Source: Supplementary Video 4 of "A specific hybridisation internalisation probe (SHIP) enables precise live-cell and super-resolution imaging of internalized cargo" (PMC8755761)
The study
The authors test whether a DNA-based internalisation assay (SHIP), developed for flow cytometry, can be used in microscopy to follow antigen taken up through the B cell receptor. A fluorescent single-stranded DNA probe is attached to anti-IgM antibody, which acts as a surrogate antigen. A complementary DNA strand carrying a dark quencher is designed to switch off probe it can reach outside the cell.

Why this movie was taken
It is part of the live-imaging tests with endosome markers. A mouse A20 D1.3 B cell on fibronectin was labelled on ice with ATTO 647N-probe anti-IgM, then warmed to 37 °C. Panels show the same cell: left, GFP-Rab5 (early endosome marker, cyan); middle, RFP-Rab7 (late endosome marker, yellow); right, labelled antigen (magenta). Quencher is added during the recording without stopping it; the exact moment is not known here. Spinning disk confocal, one slice, one frame every 5 s, 151 frames (about 12.5 min). Scale bar 5 µm. It is probably the first of two such movies; which one is not certain.

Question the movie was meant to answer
Where is the antigen signal before and after quencher addition, and how does it relate to Rab5 and Rab7 signals over time?

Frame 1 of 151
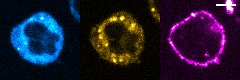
This B cell carries IgM receptors that bind the probe-labelled anti-IgM as a surrogate antigen. From other work, cross-linking these receptors triggers Src-family kinase and Syk signalling, and receptor and antigen go inward largely through clathrin-coated pits, although how far uptake needs the signalling is debated (PMC3553015). In the textbook route, vesicles fuse with Rab5 early endosomes, which mature as Rab7 replaces Rab5; in A20 D1.3 cells, antigen has been found with peripheral Rab7 vesicles very soon after uptake (PMC9468668). The quencher strand should silence only probe it can reach from outside, so the experiment will ask which antigen has really left the surface.

The movie's legend gives about 15 min at 37 °C before recording, yet most antigen still lies at the plasma membrane, in an almost continuous, slightly clumpy rim. This cell has therefore left much of its antigen outside, and uptake in the warm has already had time to act. The clumps may be receptor clusters, but membrane folds could look similar. A few faint spots and a hazy patch lie just inside the rim; they may be internalised antigen, although membrane infoldings cut by this single slice are an alternative that quencher could test. GFP-Rab5 is largely diffuse in the cytoplasm surrounding the lobed nucleus, consistent with a big soluble pool, with only a few bright endosomes. Rab7 marks more distinct late endosomes, many near the nucleus. The inner antigen patch lies in a Rab-rich region, but that alone does not show that it is inside either compartment.

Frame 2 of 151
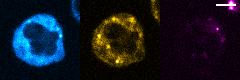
The quencher has now reached this cell: the plasma-membrane rim of antigen loses about 95% of its displayed signal within one frame interval, nominally 5 s. Endocytosis could not empty the whole surface that fast, and no matching antigen appears inside. GFP-Rab5 and RFP-Rab7 remain bright and a neighbouring object still gives probe signal, though dimmer, which argues against lost focus or a detection fault. In the study's companion movie with a second label on anti-IgM, that label stays on the membrane when the probe goes dark. The simplest reading here is the same: quencher strands hybridised with exposed probe, so the antigen is probably still on its receptors but silent.

A few spots survive, the brightest in the cytoplasm between nucleus and membrane. It lies on weak Rab5 and Rab7 signals of similar strength, so it cannot be assigned to an early or a late endosome. A much brighter focus with both Rabs, about 1.7 µm away, carries at most faint antigen. Most of the inner haze I took as possible internalised antigen has faded, so much of it was probably quencher-accessible membrane. The lower inner spot dimmed too, through partial accessibility or drift out of the slice. Little antigen in this slice is therefore protected.

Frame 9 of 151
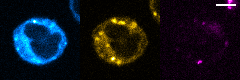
The plasma membrane stays dark over these 35 s, while the small protected antigen pool moves within the cytoplasm. The bright spot from frame 2 fades by frame 4, probably as its vesicle leaves the slice. Another appears near the lower membrane between frames 5 and 7 and persists. Antigen quenched at the surface would carry its quencher inward and stay dark, so this spot most likely entered the cell earlier and has now moved into the slice.

In frames 8 and 9 it overlaps one of two Rab7 spots, with no distinct Rab5 spot, hinting at a late endosome, although close neighbours could blur together. A second small antigen spot appears in the same frames near the top, on a bright Rab7 focus and again without compact Rab5, so a Rab7 compartment already holds antigen at two places. A peripheral antigen spot follows the cell edge as the cell rounds out, and dims; a small Rab5 spot meets it in frame 9. It could be a newly sealed vesicle or an incompletely quenched cluster. Elsewhere near the top, Rab5 and Rab7 spots overlap with little antigen.

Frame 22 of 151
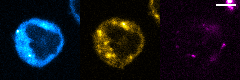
The protected antigen pool stays small but mobile, and separate carriers now show different Rab identities. The bright lower spot stays on Rab7 until frame 14, when a compact Rab5 focus coincides too, and is only a faint patch on both Rabs by frame 15. A sharp spot returns between frames 20 and 22; this may be the same vesicle leaving and re-entering the slice, or a different one. By frame 22 it sits on its own Rab7 focus, about 1 µm from a neighbouring focus with both Rabs, so a late endosome next to a mixed one fits better than one drifting carrier.

Near the top, the other small spot keeps to its Rab7 focus in most frames to 18, with compact Rab5 only at frame 18, a second probable late endosome. At the opposite side, faint antigen stays with a peripheral Rab5 spot in most frames from 11 to 21, while Rab7 there is weak. This is the best early-endosome candidate so far, persisting for nearly a minute. The persistent spot at the nearer-nucleus edge has lost its Rab5 partner, so that meeting was probably transient; incomplete quenching remains possible. The plasma membrane is otherwise still largely dark, though a haze appears where the lower edge flattens, perhaps tilted membrane with residual signal.

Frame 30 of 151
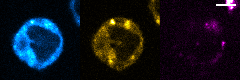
The B cell now gives its strongest case yet for antigen in an endosome between early and late identity. The lower protected spot sits beside Rab7 in frame 23, then coincides with compact Rab5 and Rab7 spots in frame 25 and again, after moving, in frame 27; Rab5 is weaker in frame 26. Shared movement makes chance crowding less likely and fits Rab5-to-Rab7 transition, though tethered neighbours remain possible. By frame 29 antigen and Rab5 are gone there while dimmer Rab7 remains, so the carrier probably left the slice.

At the opposite edge, the early-endosome candidate keeps faint antigen on a Rab5 focus from frames 23 to 28, with Rab7 still weak. In frames 27 and 29 a second antigen spot just below it carries both Rabs. Antigen is thus probably spread over endosomes of different maturity.

Near the top, a grainy antigen patch brightens. Its inner spots overlie a Rab7 cluster, whereas its brightest part extends beyond the Rab-filled cytoplasm, so endosomes and residual surface signal probably lie side by side there. The persistent edge spot still lacks a Rab partner. A Rab5-poor area opens beside the nuclear notch, probably a nuclear lobe entering the slice.

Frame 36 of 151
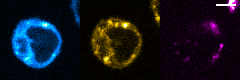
The B cell again carries antigen in a Rab7 compartment, and this time the association lasts. An antigen spot appears in the lower cytoplasm on a Rab7 focus at frame 31, brightens by frame 33, then moves outward with Rab7 until frame 36, when antigen dims. Rab5 adds only a weak bump there in frames 33, 35 and 36, and none in 31, 32 or 34, so this is a Rab7-biased endosome with at most a little Rab5. Six frames of shared movement make chance overlap unlikely, although tethered vesicles remain possible.

Near the top, a bright Rab5 focus joins Rab7 within one frame, more likely an endosome entering the slice than gradual recruitment. A weak antigen spot overlaps it from frames 31 to 33. The main antigen patch condenses nearly 2 µm away, close to the cell edge and outside the Rab signal, so residual signal on folded or tilted membrane is plausible there.

On the side with the small nuclear lobe, the second carrier noted before keeps faint antigen with both Rabs in most frames. Along the opposite lower edge, the antigen haze resolves by frame 36 into a spot on small Rab5 and Rab7 foci, perhaps a peripheral endosome. The persistent edge spot still lacks a Rab partner.

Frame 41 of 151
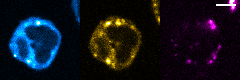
The B cell now adds a compact Rab5 focus to an antigen endosome that already carried Rab7. The lower protected spot stays with the same Rab7 endosome through frame 41 and is brightest around frame 40. Rab5 there sharpens into a compact focus from frame 38 while Rab7 stays bright, the reverse of simple conversion. Fusion with a Rab5 vesicle, tethering, or a better-centred slice could explain this.

The peripheral carrier beside the small nuclear lobe also holds faint antigen with bright Rab5 and Rab7, in most frames to 41, so mixed identity is not unique to one endosome.

Near the top, one endosome carrying both Rabs travels about 1.7 µm along the cortex in 25 s, a pace compatible with motor-driven transport. The antigen patch stays behind and tightens at the cell edge without clear Rab signal, which favours residual surface or folded-membrane signal over gathered endosomes.

On that same side, antigen spots line up along the edge, mostly just outside nearby Rab foci. The exception is a spot overlapping a focus with both Rabs from frames 36 to 40, which keeps the peripheral-endosome reading alive there. Incompletely quenched clusters fit the others better, and that focus becomes less clearly matched by frame 41.

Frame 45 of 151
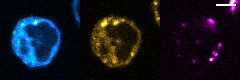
The B cell's main antigen endosome changes character here. The lower antigen spot shifts nearly 1 µm and dims but stays visible, whereas its compact Rab5 focus is lost between frames 42 and 43, about 25 s after it formed. Rab7 weakens as well without vanishing, so this could be Rab5 release during maturation, but the antigen carrier parting from a tethered endosome, or a focal shift, fits too.

A better late-endosome candidate sits in the nuclear notch, where faint antigen coincides with a small Rab7 focus across frames 42 to 45 and Rab5 forms no matching spot; both signals are weak.

On the side with the smaller nuclear lobe, a Rab5 focus appears at frame 42, lies beside faint antigen at frame 43, then disappears, probably crossing the slice. Lower on that side, the peripheral mixed carrier keeps its antigen while Rab5 and Rab7 both weaken, which looks like focus rather than conversion. By frame 45, antigen appears near the top with small Rab5 and bright Rab7 foci, suggesting another mixed-identity endosome.

The opposite edge's antigen resolves into discrete foci, still mostly outside the nearest Rab7, so incompletely quenched surface clusters remain plausible.

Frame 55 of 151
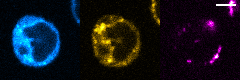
The B cell shows its best sign yet of an antigen endosome losing Rab5 while keeping Rab7. In the upper cytoplasm beside the nucleus, faint antigen accompanies compact Rab5 and Rab7 foci through frame 49. By frame 50 the sharp Rab5 focus has gone, but Rab7 persists with antigen and spreads into a cluster by frame 55. Departure from the slice alone explains this poorly. Rab conversion fits, although weak Rab5 foci return nearby and crowding endosomes could mimic it.

On the smaller-lobe side, the peripheral carrier keeps faint antigen with both Rabs through frame 52, so it is a mixed rather than a plain early endosome; it disappears by frame 55. The lower antigen reappears sharply on Rab7, without compact Rab5. A further spot near the lower edge, inside the surface foci, sits on Rab7 with weak Rab5 at frames 54 and 55.

In the nuclear notch, antigen hardly moves while its own Rab7 signal weakens; the brightening Rab7 cluster lies about 2 µm away, a different compartment. The late-endosome reading is therefore less secure there. The opposite edge's foci merge into an arc following the cell outline, favouring residual surface antigen over separate endosomes.

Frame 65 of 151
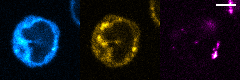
The B cell keeps its protected antigen in several Rab environments, and the Rab7-biased one persists. Beside the nucleus in the upper cytoplasm, a small antigen spot stays on the Rab7 cluster through frame 65 without a matching compact Rab5 focus, while the cluster itself rearranges. This supports the late-endosome reading from frame 55, though crowding still limits certainty. In the nuclear notch, faint antigen stays almost still on weak Rab7, then both sharpen together at frame 65.

Near the smaller nuclear lobe, a sharp Rab5 focus at frames 60 to 62 carries faint antigen and weak Rab7 by frame 62, then vanishes, probably by leaving the slice. The lower antigen spot and its bright Rab7 partner are gone by frame 57, as expected of one carrier moving out of focus. The spot near the lower edge stays with Rab7 and weak Rab5 until frame 60, then is lost.

The edge antigen arc compacts and follows the membrane as that side flattens, still favouring residual surface clusters. Yet at frame 65 a Rab5- and Rab7-positive endosome appears just inside, where a weak antigen spot overlaps it. One frame cannot distinguish fresh uptake from passing proximity. The upper antigen patch fades into haze, probably defocusing.

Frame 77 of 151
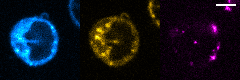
The B cell now holds protected antigen on a Rab7 compartment that is both stable and free of a compact Rab5 focus, its best late-endosome candidate. In the cytoplasmic strip indenting the nucleus, one antigen spot and one Rab7 focus stay together from frame 65 to 77 (about a minute), almost stationary. Fainter antigen has stood at this site since about frame 40, so the compartment was probably there throughout and has come into better focus. This reverses my frame 55 doubt.

Elsewhere carriers remain mobile. Antigen spots appear at or beside the upper Rab7 cluster as it breaks into separate foci. A lower spot coincides with Rab7 around frames 72 and 73, and another near the lower edge meets both Rabs at frames 75 to 77.

Beside the edge antigen, the Rab5 focus loses its sharpness after frame 67, but a small inner antigen spot stays paired with a Rab7 focus there at frames 70 to 71 and 74 to 77, separate from the cluster. A peripheral endosome carrying protected antigen now fits better than passing proximity; whether it took antigen from that cluster is not seen. The upper patch sharpens again, supporting defocus earlier. A thin-walled loop appears beside it at frame 77, probably a bleb or curled ruffle, without clear antigen.

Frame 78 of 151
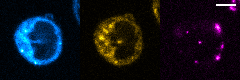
The B cell keeps its protected antigen in the same two kinds of compartment across this 5 s step. It shifts by about 1 µm, but its neighbour shifts similarly, so this is movement of the field rather than migration. Relative to the cell, the antigen spot in the nuclear cleft stays with its Rab7 focus, still without compact Rab5. Surviving the jolt together strengthens the late-endosome reading, although tethered neighbours would also move together.

Near the lower edge, antigen sharpens on the spot carrying both Rabs, extending the mixed-identity association from frames 75 to 77. The focal plane probably changed too: the Rab5-poor gap beside the nucleus fills in, and a Rab5 focus at the opposite cortex is lost. The brighter antigen, and the sharper Rab5 focus on the smaller-lobe side, therefore need not mean new recruitment or delivery.

The edge antigen stays peripheral and the rest of the membrane dark, so no new uptake is evident.

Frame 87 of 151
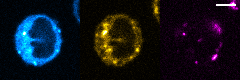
The B cell now puts antigen, Rab5 and Rab7 together on one strong focus beside the nucleus at frame 87. A comparably clear three-way match appeared in this cluster at frames 80 and 81 and a weaker one at frame 84, but the one at frame 87 comes with Rab7 brightening as well, so a fusing Rab5 vesicle or an endosome entering the slice fits better than slow recruitment. Rab5's repeated return weakens my frame 55 and 65 case for Rab5 loss in this cluster; a second antigen spot just above still sits by Rab7 without compact Rab5.

Near the lower edge, the antigen carrier gives another brief Rab5 loss. Antigen and Rab7 stay together throughout, but the compact Rab5 focus present to frame 80 is gone at frame 81, stays weak to frame 86 and returns at frame 87. One-way conversion would not return, so focus, tethering or repeated Rab5 contact is likelier.

In the nuclear cleft, antigen dims after frame 79 while Rab7 alternates between a dot and a streak, suggesting a carrier tilting or leaving focus.

The loop sinks back by frame 84, as a retracting bleb or ruffle would, without delivering visible antigen. The upper edge patch turns hazy; the lower edge focus stays on the outline, away from the nearby Rab7 endosome.

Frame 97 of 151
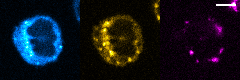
The B cell is gathering protected antigen and both Rabs along the nuclear margin, and a new mixed-identity carrier appears there. In the lower cytoplasm, antigen meets Rab5 and Rab7 at frames 90 and 91, is lost by frame 92, then returns at frames 95 to 97 on a bright Rab7 focus, with compact Rab5 clearest at frame 96. The gap makes slice crossing likelier than sudden delivery, and this may be a different vesicle.

In the upper cytoplasm, the bright three-way match of frame 87 is replaced at frame 89 by another nearly 3 µm away, too ambiguous to call one moving endosome. From frames 91 to 92, antigen there sits on Rab7 with little compact Rab5; from frames 93 to 97 it coincides with Rab7 and a Rab5 focus, weaker at frame 95. Rab5 is thus joining or coming into focus on a Rab7 carrier, the opposite of what one-way maturation would show.

The nuclear-cleft antigen is almost gone as its cytoplasmic strip becomes less continuous, favouring a change of slice. The cell bulges on its cytoplasm-rich side, while edge antigen separates into foci still mostly apart from Rab foci.

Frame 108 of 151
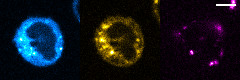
The B cell keeps one protected antigen carrier almost anchored at the lower nuclear margin for this 55 s. Antigen and a bright Rab7 focus stay together there while several compact Rab5 foci gather around them, overlapping at frames 103 to 104 and flanking them at 106. Early endosomes docking or fusing with a more mature compartment would fit; I see no Rab5-to-Rab7 replacement. The antigen spot looks two-lobed at frames 103 to 106 and single again at 108, and at frame 107 a small separate spot lies about 1.3 µm away, so touching vesicles are possible.

On the thin side, a small antigen spot sits with Rab7 just inside the edge at frames 99 to 103, a probable endosome distinct from the surface foci. Near the outer pole, a strong Rab5 and Rab7 focus at frame 108 carries at most faint antigen, so mixed identity alone does not imply much cargo.

The upper edge patch brightens to frame 106, then fades without matching Rab foci. The lower arc breaks into foci that stay on the outline, still favouring residual surface antigen.

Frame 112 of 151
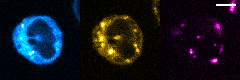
The B cell's protected antigen at the lower nuclear margin now looks like more than one carrier. The antigen that appeared single at frame 108 stretches by frame 110, and a smaller spot lies about 1.3 to 1.6 µm from it at frames 111 to 112. The larger spot remains on the bright Rab7 focus, with a Rab5 doublet alongside; the smaller has no clear Rab7 focus of its own. A similar small spot was already there at frame 107, so two vesicles meeting and parting in and out of the slice fits at least as well as tubule fission from a sorting endosome.

In the upper cytoplasm, a compact Rab5 focus joins antigen and Rab7 at frame 110 and stays through frame 112. Docking or fusion of an early endosome would fit, as would an endosome entering the slice.

Antigen and Rab7 sharpen together in the nuclear cleft as its cytoplasm reappears, with only diffuse Rab5. That strengthens the focal-shift explanation for their earlier loss and the late-endosome reading. On the thin side, inner antigen matches Rab7 at frame 112, while the edge foci remain on the outline.

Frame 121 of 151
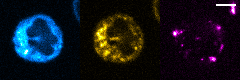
The B cell keeps antigen on mixed-identity endosomes, and the upper-cytoplasm one now lasts: antigen, Rab7 and a compact Rab5 focus stay together from frame 112 to frame 116. At frame 117 that sharp Rab5 focus is gone while antigen stays on Rab7, and it has not returned by frame 119. Rab5 release would fit, but the antigen has also broken into several spots by frame 118, so crowding or sorting could look the same.

At the lower nuclear margin, the lobed antigen coincides with both Rabs in frame 119. By frame 121 it has almost vanished, yet bright Rab5 and weaker Rab7 remain nearby, so the carrier probably left the slice; degradation would not normally act within 10 s. Another small antigen spot sits with Rab7 and weak Rab5 farther up.

The haze at the outer pole sharpens into the brightest antigen focus, on the cell outline and nearly 1 µm outside the nearest Rab5. Residual surface antigen coming into focus fits better than fresh uptake. In the nuclear cleft, antigen dims although its cytoplasmic strip stays visible and Rab7 becomes a streak, so slice change alone no longer explains its losses there well.

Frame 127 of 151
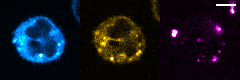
The B cell's visible protected antigen thins out here, most likely because the slice now cuts different endosomes. On the cytoplasm-rich side, the small antigen spots inside the edge are gone by frame 122. The upper Rab7 cluster then loses several foci, and the lower Rab5 doublet is gone by frame 124. Meanwhile the nucleus gains an indentation opposite the cleft, so rotation, nuclear reshaping or focal drift fits better than antigen degradation.

In the cleft, weak antigen stays on the Rab7 streak and sharpens at frame 127 with a faint Rab5 spot. This revises my previous note: tilt or focus could still explain the earlier dimming. On the thin side, Rab7 foci brighten from frame 124 and a small antigen spot meets one at frame 127, a possible late endosome. A strong Rab5 focus at the lower nuclear margin lacks equally clear antigen.

The outer-pole antigen becomes one bright focus by frame 122, then stays on the outline without a matching Rab focus. This favours a surface cluster or attached debris.

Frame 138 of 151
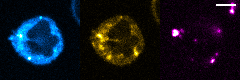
The B cell keeps protected antigen in both Rab7-biased and mixed endosomes. In the nuclear cleft, antigen dims at frame 131 but remains along the Rab7 streak through frame 138, with no persistent compact Rab5 focus. That strengthens the late-endosome reading there; a tubular compartment or a tilted one could both give the streak.

On the thin side, a small antigen spot stays with a Rab7 focus from frame 131, while Rab5 foci lie beside it, often nearly 1 µm away. This supports the possible late endosome I noted at frame 127.

At the opposite nuclear notch, an endosome with strong Rab5 and Rab7 appears by frame 133 and is lost by 138. A small antigen spot, distinct from the edge patch about 1.5 µm away, coincides with it in frames 133 to 137, so it probably carries protected antigen; appearing and vanishing together fits one carrier crossing the slice.

At the outer pole, the bright cluster stays on the outline as the nearby edge protrudes slightly. Just inside, weak antigen lies on a Rab5 focus at frames 129 and 131 with Rab7 nearly 1 µm away, and by frame 138 on a focus with both Rabs beside a second faint spot. Existing endosomes entering focus, or uptake of incompletely quenched surface antigen, could explain this.

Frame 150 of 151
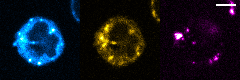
The B cell ends the recording with protected antigen still split between Rab environments, and its best late endosome now looks mixed. In the nuclear cleft, antigen and Rab7 stay together while the streak resolves into a dot; a compact Rab5 focus emerges there at frame 148 and coincides with both by frame 150. Rab7 sharpens too, so better focus may explain this, as may docking of an early endosome. My late-endosome label there was too firm.

At the opposite nuclear notch, a Rab5- and Rab7-positive endosome is back at frame 140. As at frames 133 to 137, a distinct inner antigen spot sits on it at frames 142 to 145 and again at 147 and 149, while the edge patch beside it moves closer, blurs and fades. The antigen in the endosome is therefore probably earlier cargo; delivery from the edge patch is not seen. A lower antigen spot meets Rab5 at frame 140 but lies over 1 µm from its nearest focus by frame 144.

Near the outer pole, small antigen spots separate inside the edge cluster, perhaps endosomes. Most of the membrane remains dark, consistent with lasting quenching, and no orderly Rab5-to-Rab7 transfer is resolved.

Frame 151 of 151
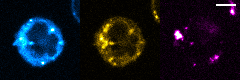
The B cell keeps antigen, Rab7 and compact Rab5 together in the nuclear cleft while all three shift about half a micrometre toward the cytoplasm-rich side in 5 s. Shared movement strengthens the mixed-endosome reading from frame 150, but the cytoplasmic strip shortens too, so tethered neighbours carried along with it remain possible.

At the lower edge, an antigen spot now meets a small Rab7 focus with no compact Rab5, a possible late endosome whose clear match rests on one frame. One nearby Rab5 focus disappears and another appears displaced by nearly 1 µm, through movement or exchange across the slice. The bright Rab5 and Rab7 endosome at the opposite nuclear notch, which carried a distinct antigen spot at frame 149, now has only a trace above the haze, probably through defocus.

The outer-pole cluster stays bright on the outline and most of the membrane stays dark. Because antigen quenched at the surface would remain dark after uptake, this small visible pool mainly reports early-protected antigen and probably underestimates total uptake.

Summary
This B cell binds anti-IgM antigen on its receptors. From other work, cross-linked receptors are endocytosed and their antigen reaches Rab7 compartments for processing, in A20 D1.3 cells very soon after uptake (PMC9468668). At 0 s, after about 15 min at 37 °C according to the movie's legend, antigen still formed an almost continuous membrane rim. By 5 s the rim had lost about 95% of its displayed signal while both Rabs stayed bright, so quencher had probably silenced exposed probe rather than uptake clearing the surface.

A small, mobile pool of inner spots remained, mostly on Rab7 foci. One peripheral spot kept to a Rab5 focus with little Rab7 from about 0:50 to 2:15. Another near the small nuclear lobe held both Rabs from about 2:10 to 4:15. In the lower cytoplasm, antigen moved with Rab7, and compact Rab5 joined it only from about 3:05 to 3:25. Antigen stood in the nuclear cleft from about 3:15, clearest with Rab7 from 5:20 to 6:30, without a persistent compact Rab5 focus; a similar association there gained a Rab5 focus by 12:25. Near the lower nuclear margin, antigen with Rab7 sat among several Rab5 foci around 8:30 to 9:15. Clusters on the cell outline strengthened over the first 4 min, and one near the outer pole became prominent from about 10:00. Most of the membrane remained dark to 12:30.

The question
The movie answers much of this. Before quencher, antigen is mostly at the membrane; from frame 2 the signal is a few inner spots plus residual edge clusters. Inner antigen is mainly a Rab7 population: of the spot sightings more than about 1.2 µm inside the outline, roughly 85% coincide with a Rab7 focus, against about 30% when antigen is compared with Rab images 75 s apart. About 20% also have a compact Rab5 focus (about 3% by the same comparison), nearly always together with Rab7. These are repeated sightings of a limited number of carriers in one cell, and diffuse Rab5 may hide weak foci. Mixed examples last longest in frames 27 to 52 and 110 to 116. A Rab5-biased carrier is rare but lasts in most of frames 11 to 28. No orderly Rab5-to-Rab7 transfer is resolved: Rab5 is lost from Rab7-positive antigen at frames 42 to 43, 49 to 50, 80 to 81 and 116 to 117, but also returns or joins elsewhere. Antigen quenched before uptake should stay dark inside, so later uptake is largely invisible.

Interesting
1. Some antigen clusters on the cell outline resist quenching. Edge signal more than doubles between about 0:50 and 4:00, and the outer-pole cluster brightens late, shortly before the edge there protrudes. Unlike inner spots, the bright edge clusters almost never coincide with a Rab focus. They could be dense receptor caps that exclude quencher, shallow invaginations, or attached debris, gathering or coming into focus. I am confident they persist, but unsure of their nature. A membrane dye, z-stacks and a second quencher dose or acid wash would test this.

2. Compact Rab5 foci repeatedly join or flank Rab7-positive antigen carriers, as at frames 38 to 42, 93 to 97, 103 to 112 and 148 to 151. Early endosomes may dock or fuse with mature ones, or Rab5 may be slow to leave; overexpressed Rabs or focus could mimic either. My confidence is low to moderate. Fast volumetric imaging of endogenously tagged Rabs could test this.

3. An antigen and Rab7 compartment recurs in the cytoplasm indenting the nucleus. It may be held near the microtubule-organising centre, where processing compartments often gather. The location is clear, but the mechanism is a guess. Centrosome and MHC II labels, plus nocodazole, would test it.

